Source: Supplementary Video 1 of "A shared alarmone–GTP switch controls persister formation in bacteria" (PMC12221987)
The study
The authors ask how a few genetically sensitive bacteria survive antibiotics (persisters), and whether this is related to the nucleotides (p)ppGpp and GTP. They use kill curves, mutants and a fluorescent reporter read in single cells.

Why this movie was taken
To follow the fate of individual cells through antibiotic treatment. Exponentially growing wild-type cells carrying the PlowGTP reporter (fluorescence rises when cellular GTP is low) sit on an agarose pad made with growth medium at 37 °C. One phase-contrast panel is shown, labelled "Before treatment" and then "Treatment". The drug is carbenicillin, which targets the cell wall (methods: 5 µg/ml). Cyan is Sytox Blue, a cell death dye. The reporter should appear green if shown; no green is visible in the first or last frame, so its display is uncertain. Methods give 15 min intervals; the clock runs from 00:00 to 04:53, apparently hours:minutes. Scale bar 10 µm.

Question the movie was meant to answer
How do individual cells behave before and during carbenicillin, and does their fate relate to their reporter signal?

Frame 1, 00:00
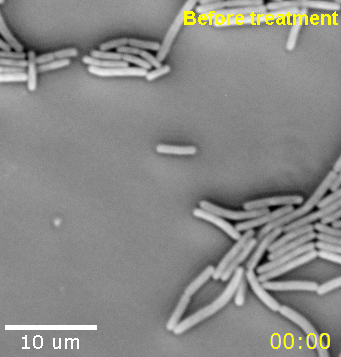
These *Bacillus subtilis* cells appear intact and in their pre-drug state. Smooth rods, many about 4-6 µm long, lie in side-by-side bundles and end-to-end chains, with narrow junctions where daughters remain linked or pressed together. Folded chains and fanned bundles suggest that lineages have grown and buckled against their neighbours, although one frame cannot give a growth rate. One rod lies alone in the open; it may have divided less than the clustered cells, or simply have been deposited separately.

Each rod holds its turgor with a thick peptidoglycan wall. Elongation and septation require new strands to be crosslinked by penicillin-binding proteins while autolysins cut old ones. Carbenicillin blocks that crosslinking, so a cell that keeps growing and cutting its wall is expected to weaken and lyse. Sytox Blue would then enter through the failed membrane and bind DNA; no cell shows it now.

In other work, (p)ppGpp inhibits GTP synthesis, and low GTP restrains transcription and growth, which could spare a cell from a drug that exploits active wall synthesis. PlowGTP is meant to mark such cells before exposure. No reporter signal is visible, but its display is uncertain, so these cells cannot yet be called high-GTP.

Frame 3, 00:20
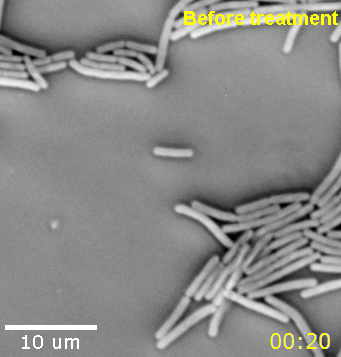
Growth is uneven before any drug arrives: some cells are building wall and lengthening, while others look paused. In the larger cluster, the curved outer rod extends by roughly a third, and the rod along the free edge of the upper middle bundle by about two-fifths, which implies doubling in very roughly 40-50 minutes. Their expansion tilts neighbours and pushes poles outward. Two end-to-end pairs come apart and slide past each other, probably because autolysins have cut the shared septal wall and growth pressure finishes the separation.

The lone rod stays about 4.1 µm long without dividing, and several short rods in the upper middle bundle also fail to lengthen. That strengthens the idea that the lone cell has divided little, and shows that clustering does not guarantee growth. These cells could be dormant, slow to restart or damaged. Low GTP is a candidate cause, but no PlowGTP signal is visible to test it. If they stay paused, carbenicillin should harm them less than growing neighbours.

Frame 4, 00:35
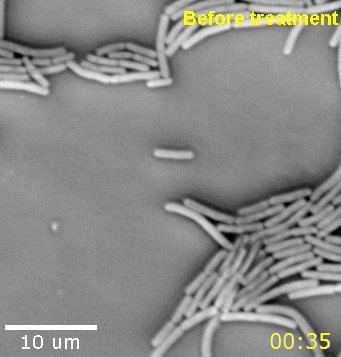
The growing cells are now completing divisions. Several long rods in the larger cluster have resolved into end-to-end pairs, and so has the free-edge rod of the upper middle bundle, now jointed near its middle. The cross-walls were probably built earlier; phase contrast shows a division clearly only once the wall narrows or splits, so one long rod may already have been two cells.

Growth continues alongside. The free-edge pair and some central lineages are roughly 15-20% longer in 15 minutes, nearer one doubling per hour than my earlier 40-50 minutes. That expansion swings a rod at the cluster's lower edge sideways and pushes the curved outer rod's free pole outward.

The lone rod still has neither lengthened nor divided after 35 minutes, and several short rods in the upper middle bundle also barely change. A persistent pause now looks more likely than a brief lag, though dormancy and damage remain indistinguishable. No Sytox Blue or PlowGTP signal is visible, so a low-GTP cause remains untested.

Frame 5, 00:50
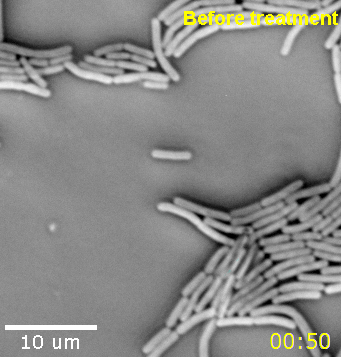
The larger cluster is still drug-free and still turning wall synthesis into new cells. A long rod on its lower edge now shows a mid-cell joint, and a long neighbour just above it has resolved into a pair. Growth against confined neighbours pushes outer poles into open space and swings one daughter out of its end-to-end line on the upper edge. In the crowded middle, rods overlap, probably forced out of a single layer.

There, faint Sytox Blue specks appear along one rod in the overlap. They suggest one membrane leaking without antibiotic, perhaps from spontaneous or mechanical damage. They barely rise above the display threshold, but no other cell has shown any in the pre-treatment frames so far. That rod keeps its shape, so I would not yet call it dead.

The upper bundle's free-edge pair lengthens only about 10%, slower than before. The lone rod stays about 4.2 µm; excluding Sytox, it appears intact but arrested. With no PlowGTP signal visible, its GTP state remains unknown.

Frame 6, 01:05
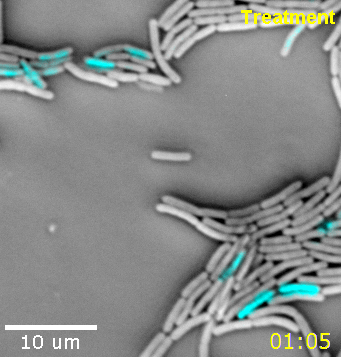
The treatment panel has begun, and some cells' membranes have already failed. Sytox Blue enters about a dozen rods, including two intact-looking neighbours in the larger cluster that now stain intensely. They keep their rod shape, so their membranes became leaky before any visible wall collapse. At least three other rods have lost most of their density with little or no stain: a short one under the upper middle bundle and one inside it fade to ghosts, and one in the left bundle breaks down to a rounded remnant, probably by lysis.

Survivors still grow: the free-edge pair lengthens roughly 15%, and its right member resolves into two daughters, the inner one sliding past its left neighbour toward the space the lysed rod left. Growth is expected, since carbenicillin blocks wall crosslinking rather than biomass production directly.

Not all deaths need be drug-caused. The speckled rod now stains strongly, so its earlier leak was probably real. Some slow-growing rods in the upper middle bundle also stain, which weakens my prediction that pausing protects; they may have been damaged already, or dye added with the drug may reveal earlier deaths. The lone rod stays unstained and about 4.2 µm long, favouring arrest over death. PlowGTP remains unseen.

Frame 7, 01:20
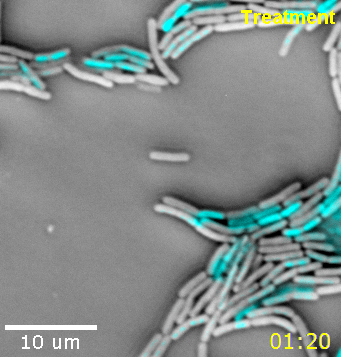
Carbenicillin killing is now spreading through the population. Many rods in the larger cluster that excluded Sytox Blue 15 minutes ago now take it up, some intensely. Others show only faint patches, perhaps dye reaching the nucleoids through newly leaky membranes, though weak signal alone does not prove death. The two rods that stained first there have dimmed and blurred, and diffuse stain surrounds neighbours deeper in the cluster. Probably autolysins keep cutting walls the drug prevents from being repaired, so permeable cells lyse and release DNA.

Growth has largely stalled even where staining is absent: the upper middle bundle's free-edge rods no longer lengthen measurably, unlike in the previous interval. Yet these recent growers still exclude dye, while more of their slow, short neighbours now stain. Visible growth history alone therefore does not predict survival here. The lone rod remains unstained and about 4.2 µm long, so it has outlasted many neighbours, but without a visible PlowGTP signal its GTP state remains unknown.

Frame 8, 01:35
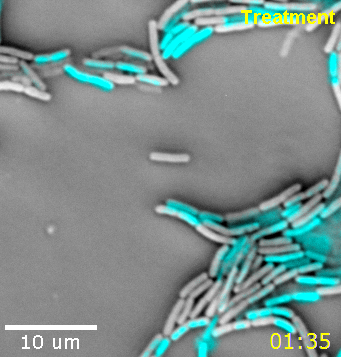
Membrane failure is now moving on to lysis, and Sytox Blue is proving a transient death mark. Three short rods in the upper bundle that held only faint patches now stain along their whole length, as do several in the larger cluster. Faint uptake was therefore often an early leak, though some faint rods have not progressed.

Earlier bright cells are fading: several short rods in the upper middle bundle have dimmed, and one rod projecting from the upper bundle is now an unstained ghost. They have probably lost or degraded the DNA that held the dye, so lack of stain no longer means survival. A long rod at the cluster's lower edge has broken down into a stained remnant with a surrounding haze, probably released DNA.

In the lower arc, stained cells sit end to end with unstained ones, as expected if completed septa isolate each membrane. The left free-edge grower now stains throughout. The lone rod remains intact, unstained and unchanged in length, with no PlowGTP signal visible.

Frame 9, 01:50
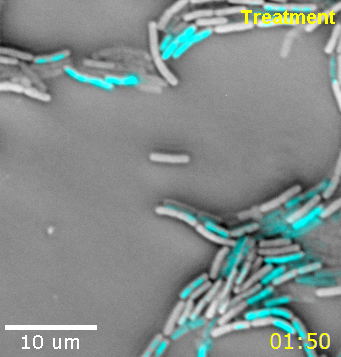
Killing and clearance of the dead now run side by side. Lysed cells are losing the DNA that held Sytox Blue: in the upper middle bundle, several rods stained at 01:35 have become low-contrast ghosts. In the larger cluster, the swollen-looking, intensely stained end of one chain has disappeared within 15 minutes, and two neighbouring stained rods have spread into a diffuse haze. Probably their weakened walls gave way and DNA escaped or was degraded.

New membrane failures appear at scattered sites, including a rod on the cluster's outer margin and several in its middle, while touching neighbours still exclude dye. Timing therefore differs from cell to cell, even under similar local exposure.

The right free-edge grower's two daughters fail differently: the outer one, dense and only patchily stained at 01:35, is already a ghost, while the inner one now stains intensely and bulges at the pole facing it, with stain spilling beyond, probably where the wall is yielding. Recent growth and early dye exclusion only delayed their deaths. The lone rod and the curved rod ending the bundle remain intact and unstained. That fits tolerance, but regrowth would be needed to show viability (PMC7136161), and no PlowGTP signal is visible.

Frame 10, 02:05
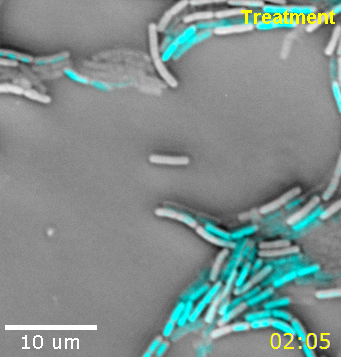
Membrane failure now sweeps through the larger cluster, probably because many cells have accumulated similar wall damage. Most rods along its lower-left flank, and an end-to-end pair near its middle, turn from faint Sytox Blue patches or no stain to staining along their length within 15 minutes. This strengthens the case that faint patches usually mark an early leak. In the lower arc, one newly permeable rod shows two separate stained blocks, probably its two nucleoids.

Lysis can follow quickly. The inner daughter of the right free-edge grower, intensely stained at 01:50, is now a ghost with a thin stained trace, and a stained rod in the cluster has dispersed into haze. An upper-bundle rod that was dense and unstained at 01:50 is already a low-contrast shell holding diffuse stain, so leakage and bulk loss can both fall between two samples. A short rod in the upper middle bundle did the reverse: it stained from 01:05, had lost its stain but kept some density by 01:50, and only now fades to a ghost, so DNA signal can go before the remaining contents.

The two rods bordering that haze largely exclude dye, as do the lone rod and the curved rod; none visibly grows, and no PlowGTP signal is visible.

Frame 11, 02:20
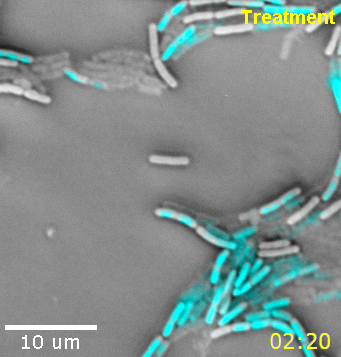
Membrane failure is now reaching much of the larger cluster's remaining unstained fraction, while earlier casualties lose their DNA. At least five rods that largely excluded Sytox Blue at 02:05 now stain strongly, including one on the left margin and one on the upper edge. Several newly stained rods show two separate blocks, probably segregated nucleoids, so these cells had likely replicated their chromosomes. Both blocks light up in the same interval, as expected if one leaky membrane still encloses both, though a finished septum could be hidden.

Lysis follows at varying speeds: a faintly stained, intact-looking rod at the cluster's right edge is now diffuse haze, so faint staining can also directly precede lysis, and an end-to-end pair has dimmed. In the left bundle, a rod stained since 01:05 and only faintly patched by 02:05 has become a ghost. Faint patches can therefore mark either the first leak or the last of the DNA, and only a cell's history tells which.

The adjacent pair beside the haze, the lone rod and the curved rod still exclude dye without visible growth. PlowGTP remains unseen, leaving the reason for their endurance untested.

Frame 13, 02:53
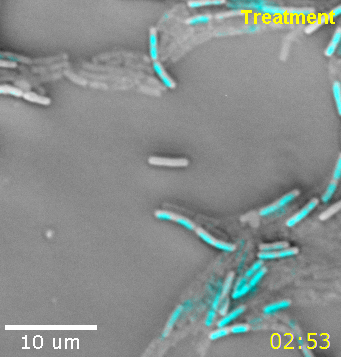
Carbenicillin is now killing most of the remaining holdouts, while DNA loss outpaces new membrane failure. The curved rod excluded Sytox Blue until 02:38 but now stains on both sides of a joint, so it was probably two linked cells that failed within 15 minutes of each other. This corrects my reading of its endurance as fitting tolerance: its death was only delayed. Of the adjacent pair, the longer rod became permeable first and its neighbour now stains faintly, so similar surroundings again did not synchronise them.

Along the cluster's lower-left flank, most stained rods have faded to ghosts, probably as DNA escapes or degrades. An upper-bundle rod went from unstained, through faint patches, to a ghost in 33 minutes. Yet the chain on the cluster's left margin stays stained and rod-shaped, so a leaky membrane need not mean rapid wall collapse.

The lone rod still excludes dye at about 4.2 µm, as do a few others. PlowGTP remains unseen.

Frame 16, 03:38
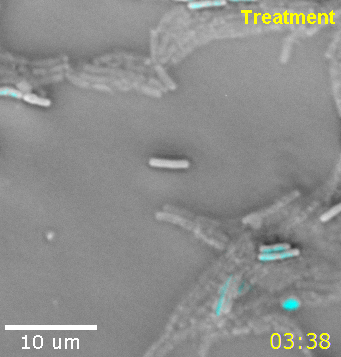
Carbenicillin has now reduced nearly the whole population to empty shells. DNA loss dominates: most rods stained with Sytox Blue at 02:53 have faded to low-contrast ghosts. Their rod outlines often persist, so wall remnants probably remain after the cytoplasm and DNA escape or degrade.

The left-margin chain empties cell by cell, its outer half by 03:08 and its inner half between then and 03:38. My contrast between this chain and rapidly lysing cells therefore reflected delay, not lasting stability. A mostly unstained rod inside the cluster lights up strongly by 03:23 and fades 15 minutes later.

One short stained rod instead bulges at one end, then shortens into an intensely stained oval, probably because its failing wall no longer holds a rod shape. The adjacent pair stays stained yet dense, suggesting slower loss of contents.

The lone rod, one at the right margin and one ending the left bundle still exclude dye without visible growth. PlowGTP remains unseen, and their viability untested.

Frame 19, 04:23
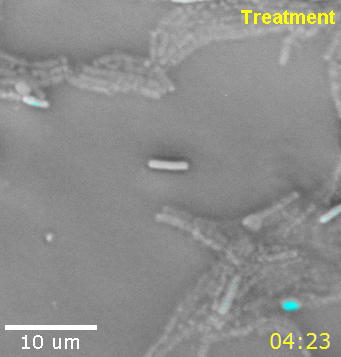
Carbenicillin's last holdouts are failing one by one, leaving the lone rod as the only clearly intact cell fully in view that still excludes Sytox Blue. The right-margin rod becomes permeable by 03:53 and the rod ending the left bundle by 04:08, so their endurance was delayed death. Both stay dense with patchy stain, suggesting their membranes leak before most cell contents are lost.

In the adjacent pair, the shorter rod stained later but empties first, by 04:08; the longer becomes a ghost by 04:23. The order of membrane failure therefore does not set the order of lysis, probably because local wall damage and autolysis differ. The oval keeps its intense stain while rods fade, so its DNA is probably trapped or compacted rather than released.

The lone rod remains dense and about 4.2 µm long. Its prolonged arrest could reflect tolerance, but persistence requires regrowth after drug removal, and without visible PlowGTP signal a low-GTP explanation remains untested.

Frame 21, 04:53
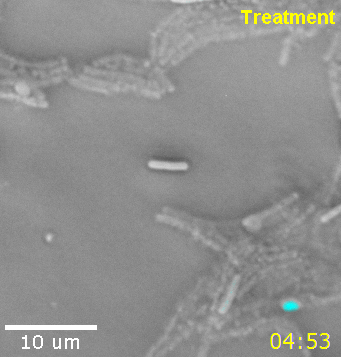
Carbenicillin's late casualties are finishing their collapse, while the lone rod outlasts them. The rod ending the left bundle loses its Sytox Blue signal by 04:38 while still dense, then becomes a ghost by 04:53. The right-margin rod also loses visible stain and dims, but keeps more density. This supports leakage before bulk loss of contents, and shows that a dense, unstained cell can already be dying; probably its DNA degrades or its dye signal drops below the display threshold before the cytoplasm empties. One cluster rod keeps faint stain, and the oval stays intensely stained.

The lone rod has excluded Sytox Blue in every sampled frame and remains dense at about 4.2 µm after nearly four hours of treatment. Its arrest preceded the drug, consistent with tolerance through low wall synthesis, but other slow cells died, so pausing alone was insufficient. Without visible PlowGTP or regrowth after drug removal, this movie establishes neither low GTP nor persistence.

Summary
Growing *B. subtilis* cells depend on crosslinking new peptidoglycan while autolysins cut the old wall, and carbenicillin blocks the crosslinking. From 00:00 to 00:50, before treatment, many clustered cells lengthened and divided, pushing their neighbours outward. The lone rod and several short rods in the upper middle bundle barely grew. By 01:05, labelled as treatment, about a dozen cells had taken up Sytox Blue, and at least three others had lost most of their density with little or no stain. Some may have been damaged earlier, since one rod already showed faint specks at 00:50.

Visible growth had largely stalled by 01:20, and membrane failure then spread unevenly, even between touching cells. From about 01:35, stained cells faded to ghosts, probably as DNA and cytoplasm escaped or degraded. Leak and lysis could both fall within 15 minutes, or be separated by more than an hour. By 03:38 most of the population was empty shells, and the last dye-excluding rods failed around 03:53-04:08. At 04:53 the lone rod was still dense, unstained and about 4.2 µm long.

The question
The movie answers this partly. It shows individual fates well: growth is uneven before the drug (00:00-00:50), death is asynchronous (01:05-02:53), and one fully visible cell, arrested throughout, stays intact to 04:53. That arrest came before the drug, which fits tolerance through low wall synthesis. However, other slow cells died by 01:50, so lack of growth did not guarantee survival, and one survivor cannot establish a rule. The reporter half of the question is not answered. No PlowGTP signal appears in any frame, whereas companion videos of the study display it brightening in single cells (Supplementary Videos 2 and 4), so its absence here may only mean it was not overlaid; low GTP in the survivor remains a hypothesis. Intact, non-growing cells should not be called persisters until regrowth after drug removal is documented (PMC7136161), so the cell is a candidate only.

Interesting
Slow-growing cells were not one group. Short rods in the upper middle bundle barely grew, yet many were ghosts by 01:50, while the lone rod endured. They may have been damaged, or still remodelling their walls. I am confident of the difference but not of its cause. Tracking growth with a membrane-potential dye and a fluorescent D-amino acid before treatment would test it.

The survivor was also the isolated cell. Contact with lysing neighbours, released autolysins or phage could hasten death, but with one cell this may be coincidence. Comparing isolated and clustered cells of matched growth rate, including autolysin and prophage mutants, would separate these.

Death had separable steps. The rod ending the left bundle lost nearly all its Sytox Blue signal by 04:38 while still dense, and emptied by 04:53; a short rod in the upper middle bundle likewise lost its stain by 01:50, before fading to a ghost at 02:05. DNA may degrade before the cytoplasm leaves. I am moderately sure of the order, less so of the mechanism; dye bleaching is possible, though the oval remnant stayed intensely stained over the last 90 minutes. A DNA-binding protein fusion, a cytoplasmic fluorescent protein and faster imaging would test it.

